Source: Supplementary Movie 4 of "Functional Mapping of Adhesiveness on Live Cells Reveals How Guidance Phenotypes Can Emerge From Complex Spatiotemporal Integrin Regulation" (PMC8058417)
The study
The authors probe how the integrins LFA-1 and VLA-4 control local adhesion on live human effector T lymphocytes, activated in vitro from donor blood, using ligand-coated beads pulled by flow, antibody staining and genome editing.

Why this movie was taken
M24 is an antibody that binds LFA-1 in its high-affinity state and is used to stain it. The movie tests using it on live cells. The lymphocytes are on a substrate coated with ICAM-1, the ligand of LFA-1. Four panels: top row, control without antibody; bottom row, with M24 at 10 µg/mL. Left column, transmitted light (labelled Transmission); right column, reflection interference contrast microscopy (labelled RICM, adhesion area), in which areas close to the substrate generally look dark. No fluorescence is shown. The printed clock runs from 00:00:00 to 00:16:30 (read as h:min:s), about 10 s per frame. Scale bar 20 µm. When M24 was added relative to the first frame is not stated.

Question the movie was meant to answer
Does M24 in the medium affect the shape, movement or substrate contact of live lymphocytes on ICAM-1, and if so how?

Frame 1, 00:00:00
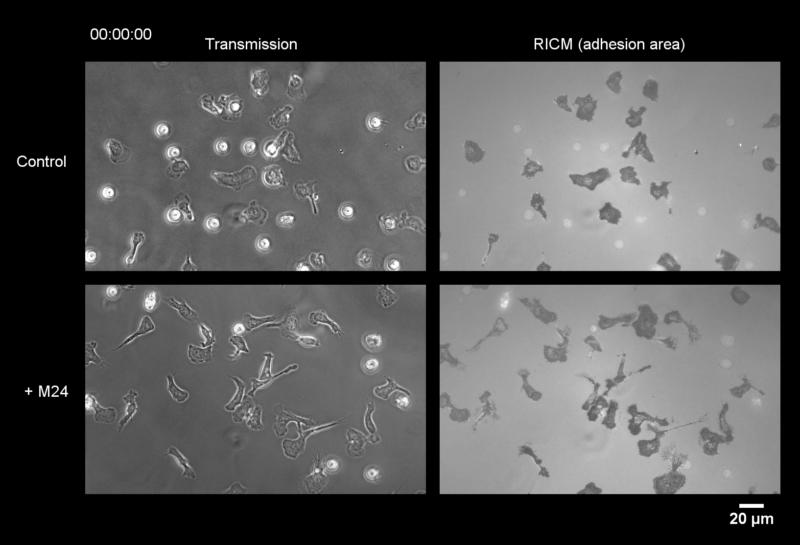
These effector T lymphocytes crawl on ICAM-1 by gripping it with LFA-1, an integrin that switches between low- and high-affinity shapes. In crawling T cells generally, actin polymerisation pushes a flat lamella forward, LFA-1 binds beneath it, and myosin contraction pulls in the rear while bonds there release, so speed depends on letting go as much as on holding. M24 recognises the high-affinity form and, in other work, can stabilise it. The test is whether this stain also disturbs that cycle of attachment and release.

Both populations are already adherent. Most control cells have spread into compact or moderately elongated shapes over dark RICM footprints, and only a few carry a narrow tail. Many others remain round and phase-bright with no dark footprint, so they have not formed a close contact.

With M24, more of the cells are drawn out, several trailing long, thin rears, and dark contact extends along parts of some tails, as expected if the rear stays bound. Fewer cells are round. The difference exists at clock zero, so M24 had probably already acted, although unequal starting samples could contribute. One frame cannot show whether these cells are crawling or stuck.

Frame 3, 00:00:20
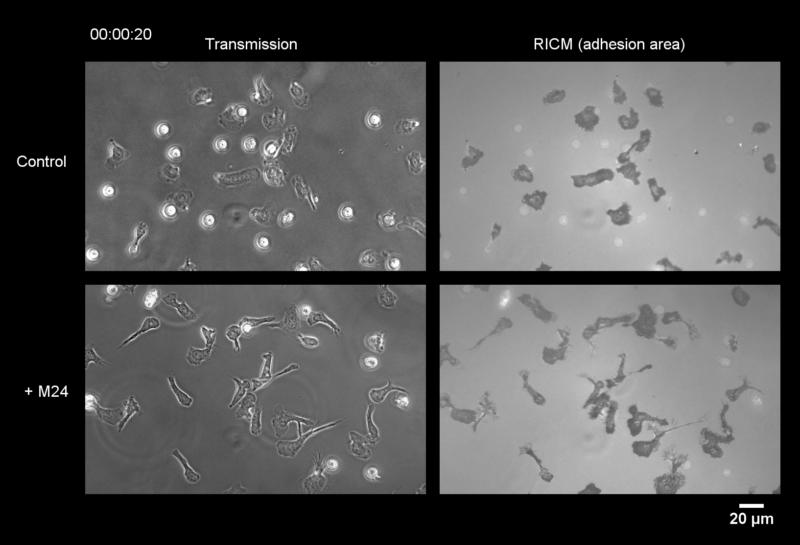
Both populations are still extending their fronts; the clearer difference is at the rear. Control cells complete the crawling cycle within seconds. One near the top pulls away from its neighbour and carries its whole footprint several micrometres. Another, at the lower left, has a narrow tail whose far half is already bright in RICM, so it is probably lifted off as a uropod; the thin dark line under the near half then disappears as the body moves on. LFA-1 bonds there have probably let go, helped by myosin contraction. T cells crawling on ICAM-1 typically hold such a detached, raised uropod behind a spread front (PMC2994845).

With M24, some fronts advance a few micrometres while the tail tips barely move, so these cells lengthen rather than translate. The long tails seen at the start mostly remain. This fits high-affinity LFA-1 slow to release ICAM-1, though twenty seconds is too short to call these tails permanently stuck.

M24 has not blocked new adhesion: a round cell on the right acquires a small dark contact and begins to flatten. Another round cell comes into focus near the top, probably settling from the medium.

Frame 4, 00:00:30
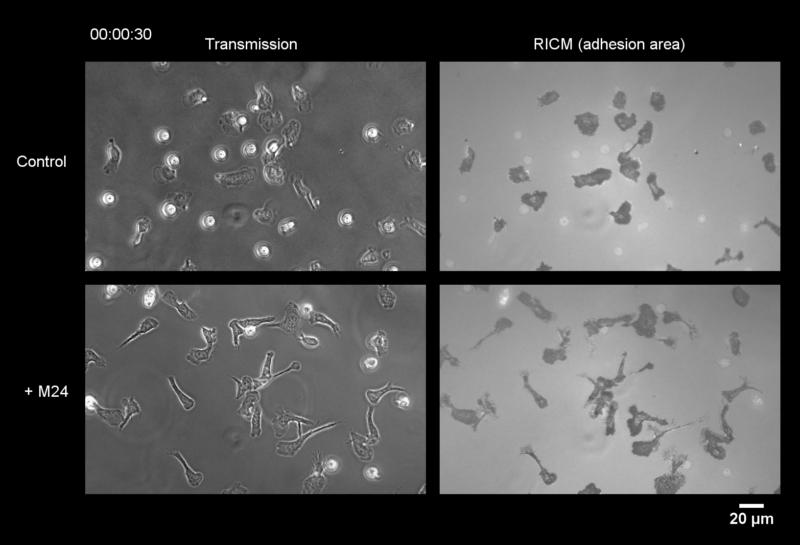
The control cells bring up their rears as fast as their fronts advance, whereas cells with M24 advance in front and remain anchored behind. The tailed control cell at the lower left moves its front about 5 µm but draws its rear tip in by roughly 9 µm, so it shortens onto a compact footprint, as expected once the rear has let go of the ICAM-1. The far-left control cell reshapes and shifts its contact within the same ten seconds. Controls can lag too: in the central pair, the dark strand linking the footprints is drawn thinner as one body moves away. Round control cells drift together by about 6 µm in this step, probably with the fluid, while spread cells keep to their own paths, so the round ones are not gripping the ICAM-1.

With M24, the lower-left cell and the single slender cell push their bulbous fronts forward slightly while their tail tips hold position, and the upper-left tailed cell barely moves. Actin-driven protrusion therefore still works in some of these cells, and the probable bottleneck is rear LFA-1 staying bound to ICAM-1, although weak rear contraction could look the same.

The newly attached cell on the right enlarges its dark contact, so early spreading continues with M24 present.

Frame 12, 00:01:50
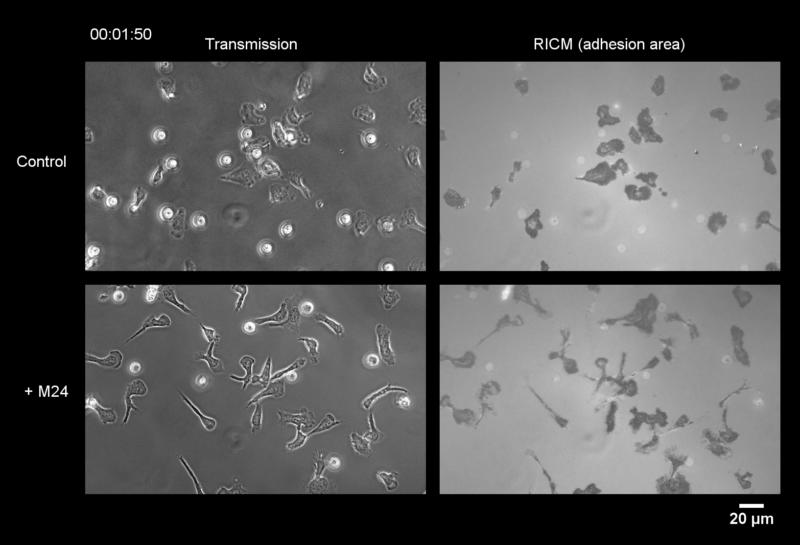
Seen over 80 seconds, M24-treated cells stretch because their rears release only in part. The single slender cell drives its front forward about 23 µm while the visible tail slips roughly 15 µm, yet a thin dark RICM line still begins close to where the tail tip lay before, so some membrane there has probably stayed bound. The upper-left tailed cell creeps only several micrometres. Retention is uneven, because a cell in the upper cluster separates and travels close to 30 µm to the field edge, clearing its old contact. LFA-1 bonds therefore still break with M24, probably more slowly in many rears.

Control cells mostly relocate as compact bodies: the far-left one covers about 30 µm. One central tailed control keeps its tail for most of this time and then draws it in, leaving nothing behind on the ICAM-1; the tail was bright or absent in RICM except at its tip. Control rears can thus linger, but with little contact beneath them.

The newly attached M24 cell is now elongated over a broad footprint without a long tail, suggesting that tails arise during crawling rather than initial spreading.

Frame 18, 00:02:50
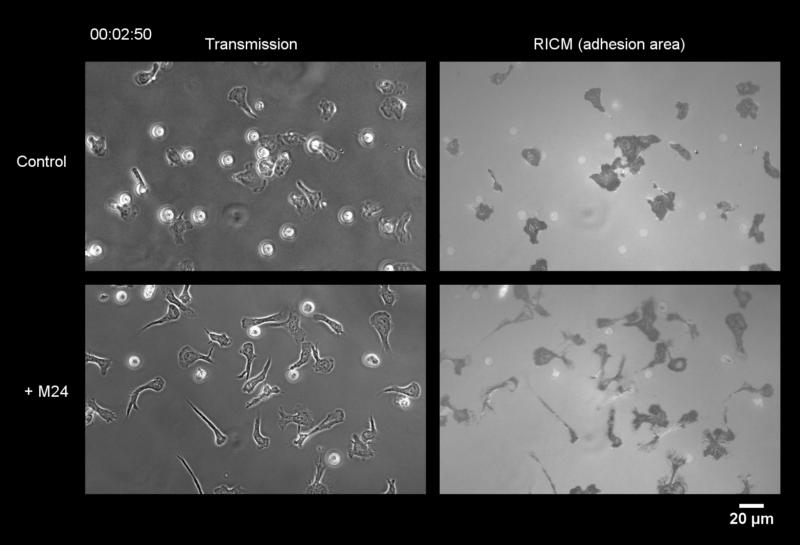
The M24-treated cells keep driving their fronts forward while releasing their rears late, so tails lengthen and new ones form. The left-hand curved cell advances its front about 20 µm but its tail tip only about 7 µm, and the lower-left tail tip hardly moves. The recently attached cell on the right, tailless a minute ago, now has a broad front and tapered rear, supporting tail formation during crawling. Retention still varies: the upper-left tailed cell, slow before, slides whole by roughly 14 µm.

Behind the slender cell, a fine dark RICM line now reaches well past the tail seen in transmission, so its last attachment lies farther back than the visible rear; it is probably adherent membrane drawn out as the cell moves on. M24 has not frozen steering, as one cell swings its lamella around while its rear remains tethered beside a neighbour.

Control cells mostly carry compact footprints along, one by about 24 µm, and one at the right edge loses its RICM tail, probably through prompt LFA-1 release.

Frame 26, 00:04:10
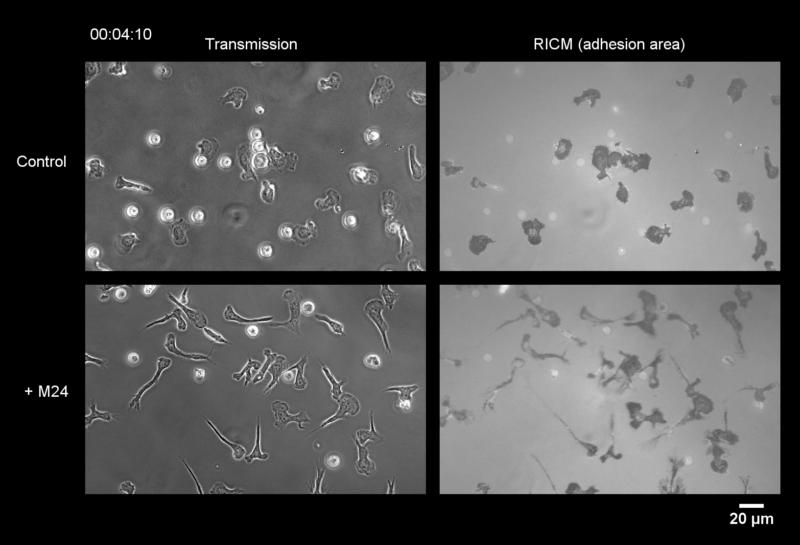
M24-treated cells are protruding normally but paying out their rears as thin, adherent threads. The slender cell shows this best: its front advances about 17 µm and its thick tail slides after it, yet the fine dark RICM line still reaches far back toward where the tail lay minutes ago. The broad-fronted cell on the left moves its front about 15 µm while its tail tip hardly moves. A cell lower in the field narrows from a thick contact to a small leading foot on a thread. Not every tail is bound throughout: one cell right of centre had a tail that was bright in RICM, probably lifted, for much of this interval.

Control cells also form tails but resolve them. The tailed cell near the top draws in its rear within about 30 s and stays compact, and a touching pair separates cleanly. The left-hand elongated control has a dark front but a bright tail in RICM, so its rear is probably lifted off the ICAM-1. M24 thus seems to keep many tails bound, probably through slower LFA-1 release. In T cells on ICAM-1, blocking calpain, which helps dismantle LFA-1 adhesions, gives a similar picture of elongated cells with attached rears and LFA-1 trails (PMC2994845). Weaker rear contraction remains possible.

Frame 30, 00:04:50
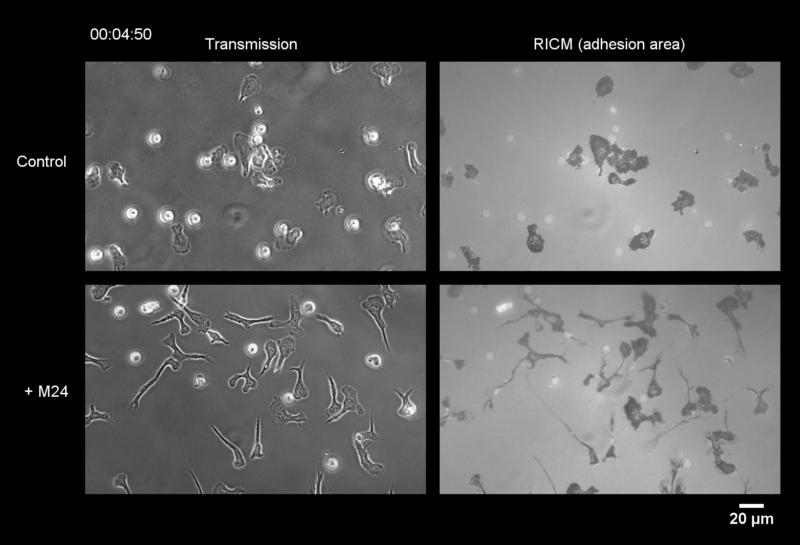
Over these forty seconds the control cells complete rear retraction, while M24-treated cells keep their rears attached even where their fronts change course. The left-hand control whose tail looked bright in RICM pulls it in within about 30 s and becomes compact, which supports my reading that its rear had already let go of the ICAM-1. The top control carries its footprint about 16 µm.

With M24, the lower-left cell extends its front several micrometres into its curved neighbour, yet both tail tips hold. The slender cell advances about 8 µm, still trailing its fine RICM thread. One upper tailed cell's broad lamella narrows while its tail remains, so the rear stays bound even as protrusion weakens. In the central cluster, two cells separate into broad-fronted forms with thin tails.

Several round M24-treated cells jump about 15 µm together in the last ten seconds, probably pushed by fluid, whereas spread neighbours hold. M24 therefore has not made every cell adherent.

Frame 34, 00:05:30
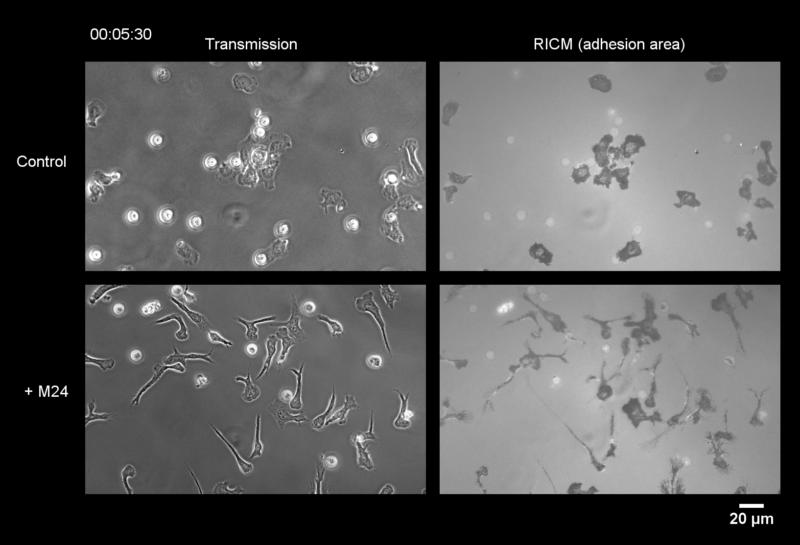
M24-treated cells can still withdraw lobes and start new fronts, but most tails hold over these forty seconds, so the release problem looks mainly local to the rear. At the upper left, two cells touch front to front: the curved one draws in its upper lamella within about 20 s while its long tail holds, and the other's front pushes alongside that tail. In the central cluster, a multi-lobed cell gathers into one rounded front over a compact dark footprint, yet keeps a thin tail. Another elongated cell sprouts a front from its flank while arms remain on both sides, giving a T-shape. This makes a general loss of contractility less likely, although weak contraction confined to the rear remains possible. The slender cell's front gains about 8 µm while its RICM thread persists.

Control cells resolve their rears in the same period: a large cell in the cluster loses its pointed tail, and the lower-left cell absorbs its rear neck within about 30 s, probably as LFA-1 releases ICAM-1 and myosin pulls in the membrane.

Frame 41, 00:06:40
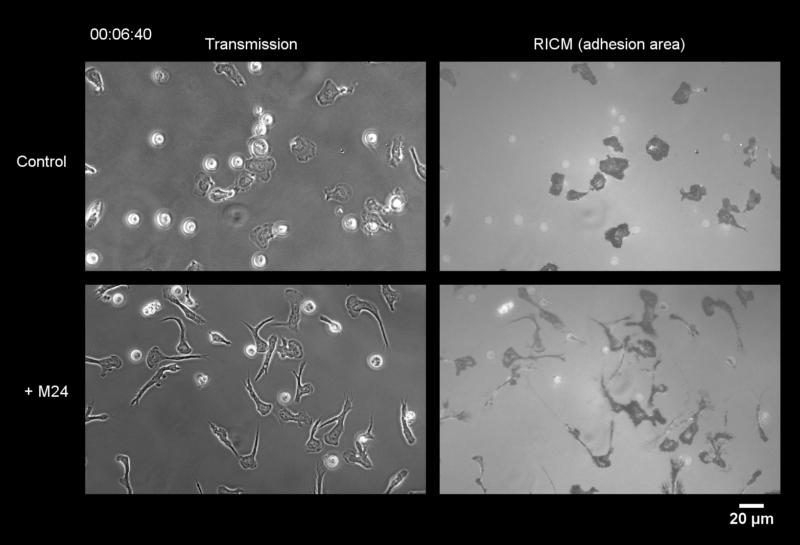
The control cells release their contacts quickly enough to pull apart, while M24-treated cells change direction with their rears still held. Over these 70 s the crowded control cluster opens into separate compact footprints, and the upper-right control travels about 35 µm, trailing only a short tail with little dark contact. A lower control shrinks its footprint within about 30 s and then spreads it again while advancing, so adhesion is being remodelled beneath the whole cell.

With M24, the slender cell starts to turn round. Its front meets a neighbour's at about 06:00 and narrows, and by 06:40 a bulge over a small new dark contact appears near the far end of its own tail. Adhesion and protrusion are thus starting on what was its held rear. The upper-right cell bends its front sideways by roughly 15 µm, yet its tail tip shifts only a few micrometres, and the upper-left curved cell pushes forward from a retained rear. Elsewhere an upper central cell broadens a formerly pointed arm into a dark-footed lamella. Polarity is therefore still flexible, which fits slow rear LFA-1 release better than failed protrusion.

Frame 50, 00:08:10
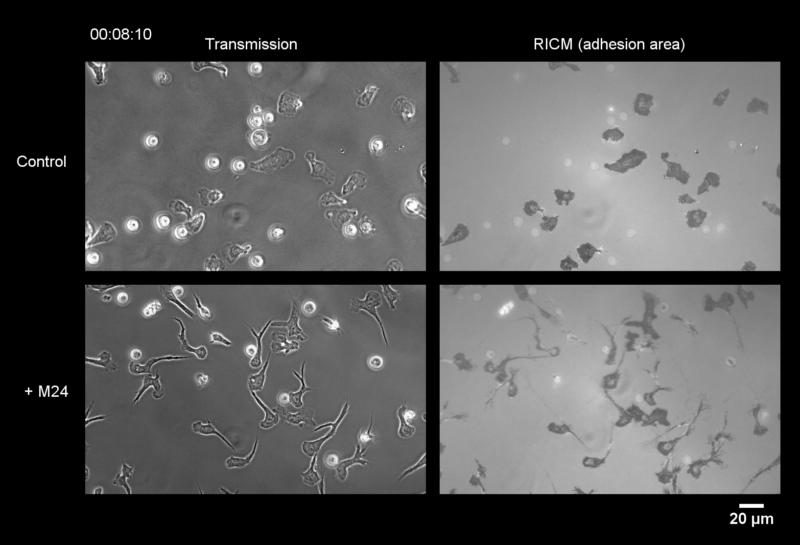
Control cells keep recycling their adhesions, while the slender M24-treated cell completes a reversal of polarity. Its bulge opens within about 20 s into a broad, dark-footed front that heads away from the neighbour by roughly 18 µm, and its former front becomes a thin tail. Beyond it, the faint dark RICM thread from its earlier travel can still be made out. The neighbour also moves off, opening the V, each cell trailing a narrow tail. A held rear can thus become a front, so M24 has not made attachment there passive.

The upper-right M24 cell withdraws its sideways front and broadens it in another direction, yet its tail tip barely moves. Other rears do slip: the upper-left curved cell moves its front about 14 µm and its tail tip about 10 µm. LFA-1 bonds probably turn over more slowly with M24 rather than locking, with myosin still able to drag some rears along.

The upper-right control carries its footprint about 35 µm in 90 s and loses its short tail. A lower control stretches, then rounds up within about 10 s, with a bright rear tip in RICM that has probably lifted off the ICAM-1. The large central control elongates to roughly 35 µm over one continuous dark contact without a thread behind it, so elongation alone is not the M24 effect.

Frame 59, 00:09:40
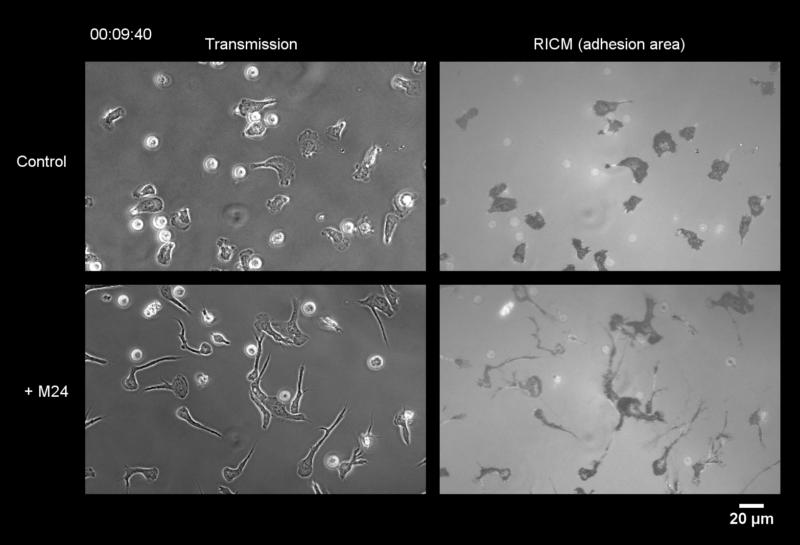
The control cells can be caught by a rear attachment too, but they peel most of the tail off the ICAM-1. The large central control I cited at 08:10 as having no thread now has one: its front fans out and turns while its tail tip stays beside a round cell. In RICM that tail is mostly bright, with a small dark spot at its tip, so LFA-1 has probably released along the shaft and left a point anchor, or the tail sticks to its neighbour. Meanwhile the lower-left control carries its footprint about 45 µm in 90 s.

With M24, many tails keep dark contact along much of their length, though some have bright, lifted stretches. The cell at the lower right of centre advances roughly 18 µm, yet its tail tip barely moves. A left-hand cell spreads a new rounded lamella ahead of a narrow tail, so protrusion remains vigorous. Another, the slender cell that reversed, drags its new tail almost as far as its front. This again favours delayed rear release over irreversible locking.

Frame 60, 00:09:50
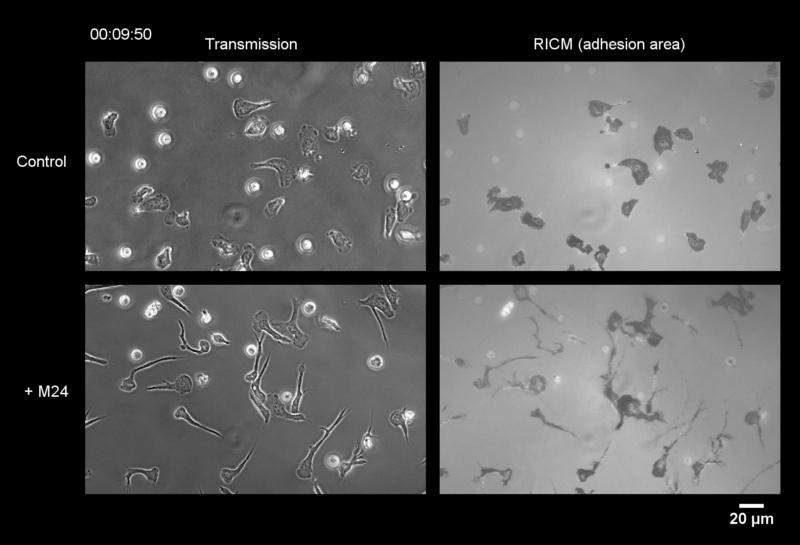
The control cells show which contacts carry load: within ten seconds nearly all the round lymphocytes are rearranged, too far to match one to one, while spread cells keep dark RICM footprints close to where they were. This is probably a fluid disturbance, carrying off cells without close LFA-1–ICAM-1 contact.

It also settles a doubt from 09:40. The round cell beside the large central control's tail is gone, yet the tail tip holds position over its dark RICM spot, so the rear is probably point-anchored to the ICAM-1 rather than stuck to its neighbour. The tailed control near the top likewise keeps its tail as its round neighbours shift. The control on the right loses the bright body at its end; that was a separate, phase-bright round cell that had reached out and stuck to it, and it was probably swept away while the spread cell held.

M24-treated cells barely change, and their round cells stay put. As that chamber was probably undisturbed, this says nothing about stronger adhesion.

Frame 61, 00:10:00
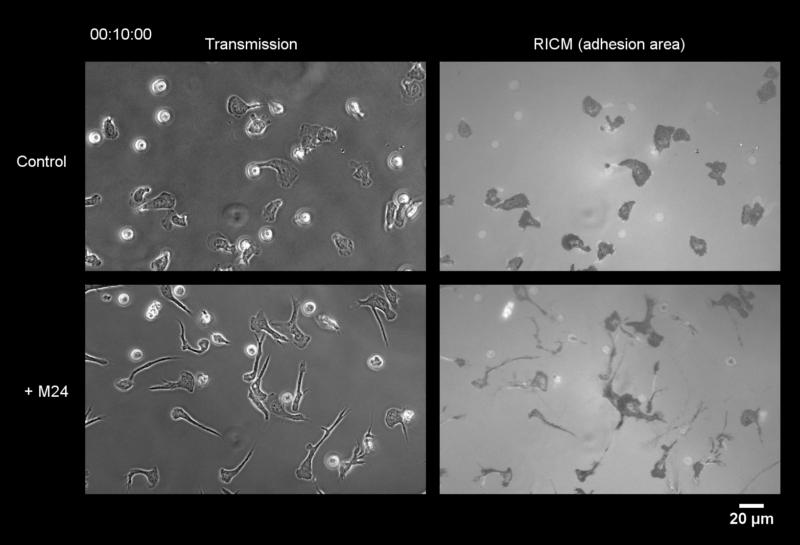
The control cell near the top shows the full rear release: its front advances about 5 µm while its tail tip draws in roughly 10 µm, and the tail's dark RICM line vanishes, leaving a compact footprint. LFA-1 along the tail has probably let go of ICAM-1 and myosin contraction has pulled in the slack. Flow is an unlikely cause, because the tail shortens along its own axis, across the direction in which the round cells drift.

Those round control cells now shift together by about 15–20 µm, while spread cells hold or crawl their own way. This supports fluid drift of cells without close contact, and this time most can be matched. One drifts over the large central control's tail tip, yet the dark spot there stays, as expected for a point anchor to the ICAM-1.

M24-treated cells barely change, and their tails keep their dark contacts; ten seconds is too short to read that as failed release.

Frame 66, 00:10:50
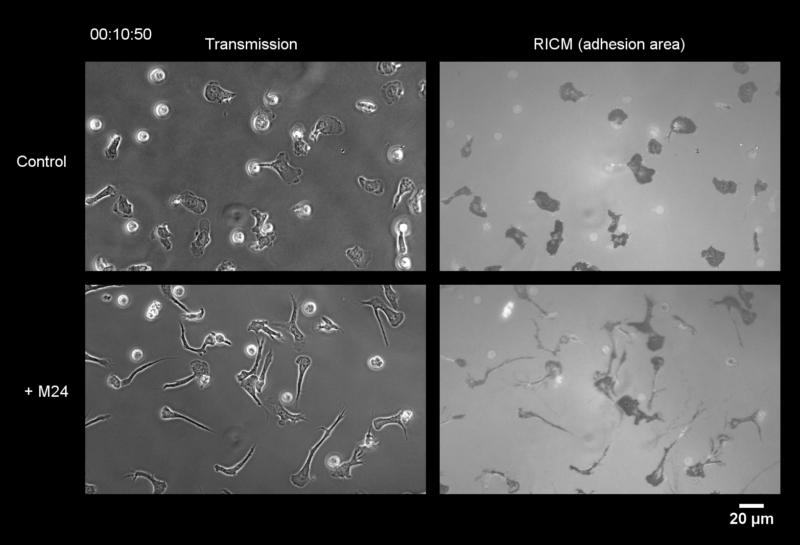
Control cells keep clearing their rears as they disentangle. The lower-left cell leaves its cluster and carries a compact footprint about 25 µm in 50 s; the top cell, tail gone, moves about 20 µm. The upper-right pair overlaps, then parts within about 30 s, stretching a thin dark RICM strand behind the leading cell. The dark spot at the central control's tail tip stayed in one place from before 09:40 while round cells left and arrived beside it, as an ICAM-1 anchor should; it has faded over the last 20 s. The anchor is probably weakening, though the tail tip now also touches a round cell that could hold it.

With M24, a narrow cell right of centre fans out a new lamella over a broad dark contact while its tail holds. The lower-centre cell does the reverse: its front footprint shrinks, yet the thin tail line persists. Protrusive contacts thus remodel faster than rear ones. Release still occurs: the left slender cell slides front and rear about 8–9 µm, and the central cluster's contact splits, consistent with slowed, not abolished, LFA-1 turnover.

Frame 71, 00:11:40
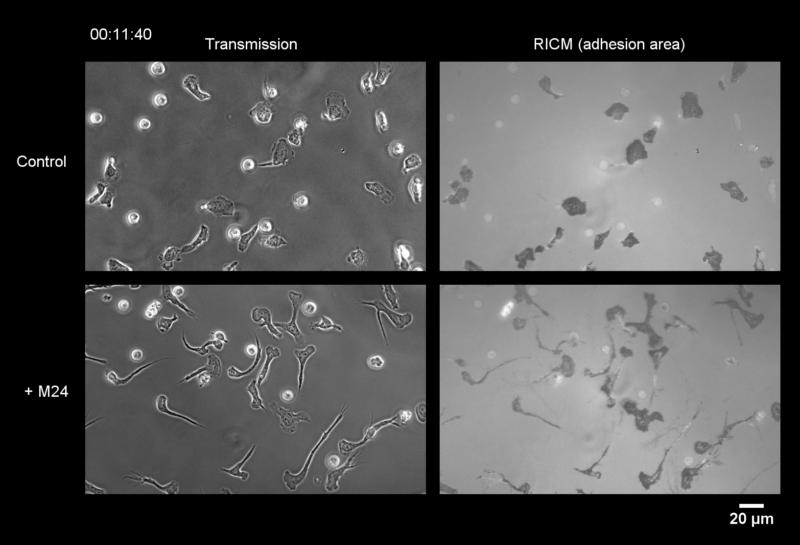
The control cells continue to release their rears soon after extending them. The upper-right cell clears its dark RICM strand within about 10–20 s and moves some 17 µm as a compact footprint. A lower-left cell carries its contact about 22 µm ahead of a bright, apparently unattached rear. Its elongated neighbour trails a thin dark strand that breaks into patches within about 30 s, as expected if LFA-1 lets go piecemeal. At the central control's tail tip a dark spot reappears, about 3–4 µm nearer the body than before, and stays put while the adjacent round cell shifts away by several micrometres. This favours a renewed point contact on ICAM-1 over sticking to the cell.

With M24, fronts remodel freely: a multi-lobed upper-central cell opens into a rounded lamella, and its neighbour's pointed arm broadens. The long lower-right-of-centre cell edges forward while its tail tip holds. Release is still possible, because a compact, tailless cell pulls about 20 µm out of the upper-left tailed form, probably two cells mistaken for one. This again suggests slowed, uneven rear release.

